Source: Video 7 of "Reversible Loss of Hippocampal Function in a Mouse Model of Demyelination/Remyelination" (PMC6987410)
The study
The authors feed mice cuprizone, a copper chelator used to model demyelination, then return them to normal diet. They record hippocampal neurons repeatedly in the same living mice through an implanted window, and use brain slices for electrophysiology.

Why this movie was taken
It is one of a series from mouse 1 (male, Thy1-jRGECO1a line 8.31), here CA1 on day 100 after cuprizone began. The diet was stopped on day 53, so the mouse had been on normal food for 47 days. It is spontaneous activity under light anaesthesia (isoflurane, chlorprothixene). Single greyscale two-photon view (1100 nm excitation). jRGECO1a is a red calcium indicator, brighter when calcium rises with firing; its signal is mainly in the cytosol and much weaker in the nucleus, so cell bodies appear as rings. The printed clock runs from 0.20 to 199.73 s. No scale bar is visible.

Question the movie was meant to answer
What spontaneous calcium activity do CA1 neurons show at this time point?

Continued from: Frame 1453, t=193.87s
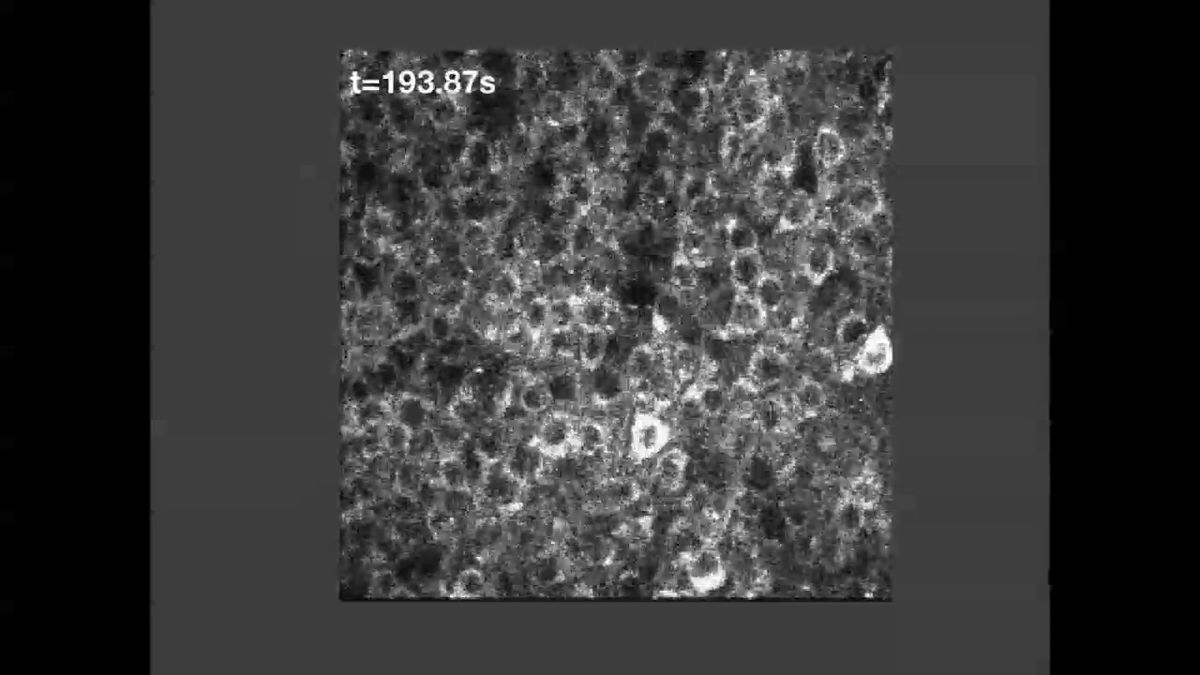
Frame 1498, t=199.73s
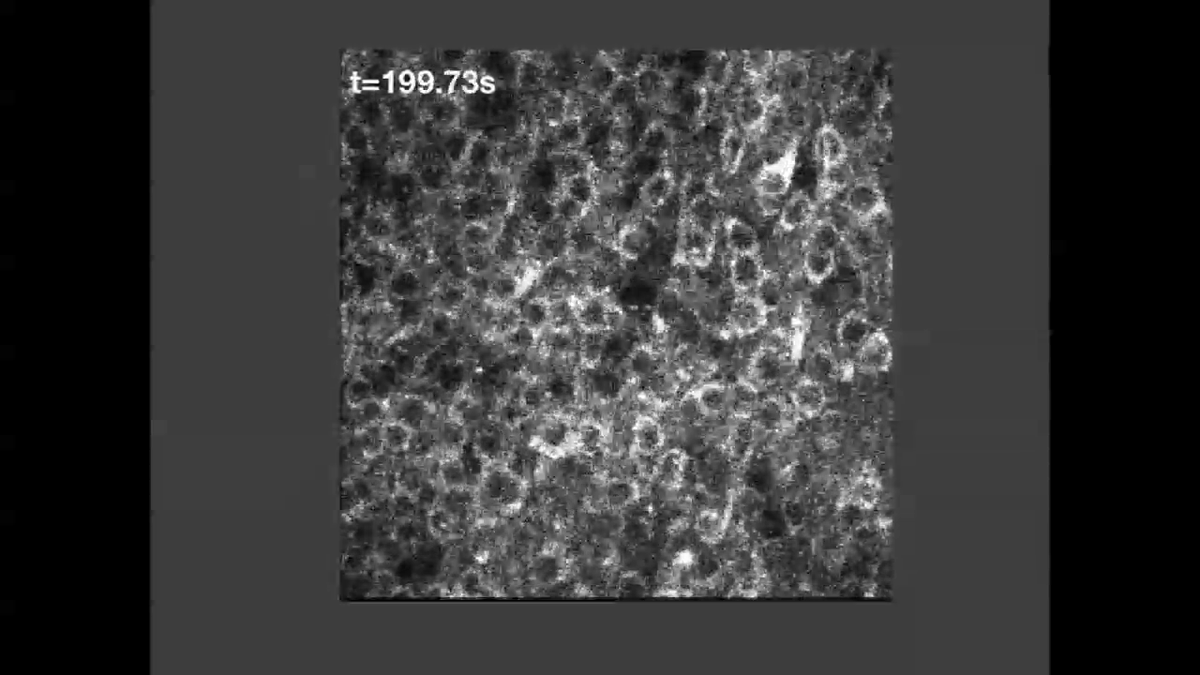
CA1 ends the recording with two changes of cast and then one of its broader overlaps. The trio from 193.87 s separates by 195.07 s: the edge and lower-margin somata fade, a neighbour of the latter lights with its process, and the soma below the vascular gap, which had fallen to half its signal at 194.67 s, is strongly lit again, so it probably fired a second burst. A pointed soma beside the gap, which had flared at 193.47 s, also fires again at 194.67 to 195.47 s. The soma below the gap is a modest ring by 196.67 s. A process at its lower pole is still bright at 195.87 s as the soma fades; this suggests continued local input or another cell's dendrite.

One soma of the persistently bright pair then flares at 197.87 s. In the final second activity spreads: at 199.07 s several somata across the layer and at the field margin are lit, and at 199.47 and 199.73 s a soma with a tapering process and several dendrite-like segments are active. About 14 to 16 separate cells and processes overlap, as many as at any earlier moment, yet they turn over within 0.4 s and most rings stay dim.

CA1 neurons therefore generate brief, recoverable calcium transients after 47 days on normal food, without layer-wide synchrony. Whether their activity has returned to normal requires comparison with earlier recordings.

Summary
CA1 pyramidal neurons integrate excitation under local inhibition. Their spikes open calcium channels, jRGECO1a brightens in the cytosol, and the signal fades as calcium is cleared; strong somatic transients fell to about half in 0.4 s and a third in 0.8 s. Small, changing groups of neurons fired throughout the recording while most rings stayed dim. The same neurons came back repeatedly: the first bright soma was half faded by 0.87 s, fired again at 1.27 s and then at least ten more times, and about 70% of the cells and processes seen to light did so more than once. Activity overlapped most at about 2.5 to 2.9, 111.0, 167.5 to 168.3 and 198.9 to 199.7 s, the largest lit area coming at 168.27 s; the group at 89.73 s was of ordinary size. Each such overlap broke up within about a second as cells rose and fell out of step. Quiet moments, such as 4.2, 18 and 117 s, were brief. Nuclei generally looked darker, and cells that appeared filled recovered to rings, so strong transients explain that look better than permanent indicator filling.

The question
At day 100, CA1 neurons show sparse, asynchronous and recurrent calcium transients and no layer-wide event. The movie answers this descriptive question clearly. Co-activity is no greater than chance: the spread and maximum of the number of active cells and processes (up to 16 at once) match what results when each one's timing is shifted independently, and no rhythm in that count stands out. Adding small artificial groups of six or more to the data would have been detected, but weak or smaller groups would not. It does not by itself show whether activity was lost or has recovered after cuprizone, or whether myelin returned. The absolute event count also depends on display scaling, so it cannot be compared directly with other recordings.

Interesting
First, the same mouse's CA1 recordings from days 53 and 58 do show more co-activity than chance by this test, whereas day 100 does not. This could mean that the network became less correlated as recovery proceeded. Isoflurane itself decorrelates CA1 (PMC8016109), so a small difference in anaesthetic depth could do the same, and there is one recording per day. Confidence is high for the day-100 result, low for the cause. Matched anaesthesia, untreated mice and more sessions would decide.

Second, an oblique process is bright repeatedly, for example at 0.47, 102.5, 148.60 and 169.47 s, almost never with either neighbouring soma. A thin process elsewhere behaves similarly: the ring beside it is active in only 7 of its 107 bright sampled frames. They may be dendrites of out-of-plane cells, or show local dendritic events. Confidence is good for repeated, separate activity, but not for its origin. Fast multi-plane imaging of sparsely labelled neurons could trace them to a soma.

Third, baseline brightness differs between cells. A touching pair of rings and one isolated ring stay brighter than most neighbours, although both members of the pair still produce large transients. The edge soma bright at 0.20 s is instead a repeated firer: it was at baseline by 2.07 s and flared at 2.87 s and more than a dozen times later. The bright pair may express more indicator or hold more calcium; jRGECO1a also accumulates in lysosomes in these mouse lines (PMC6181368), which could add a fixed signal. Confidence is moderate for a difference, low for the cause. A calcium-insensitive reference fluorophore or lifetime imaging could separate these.

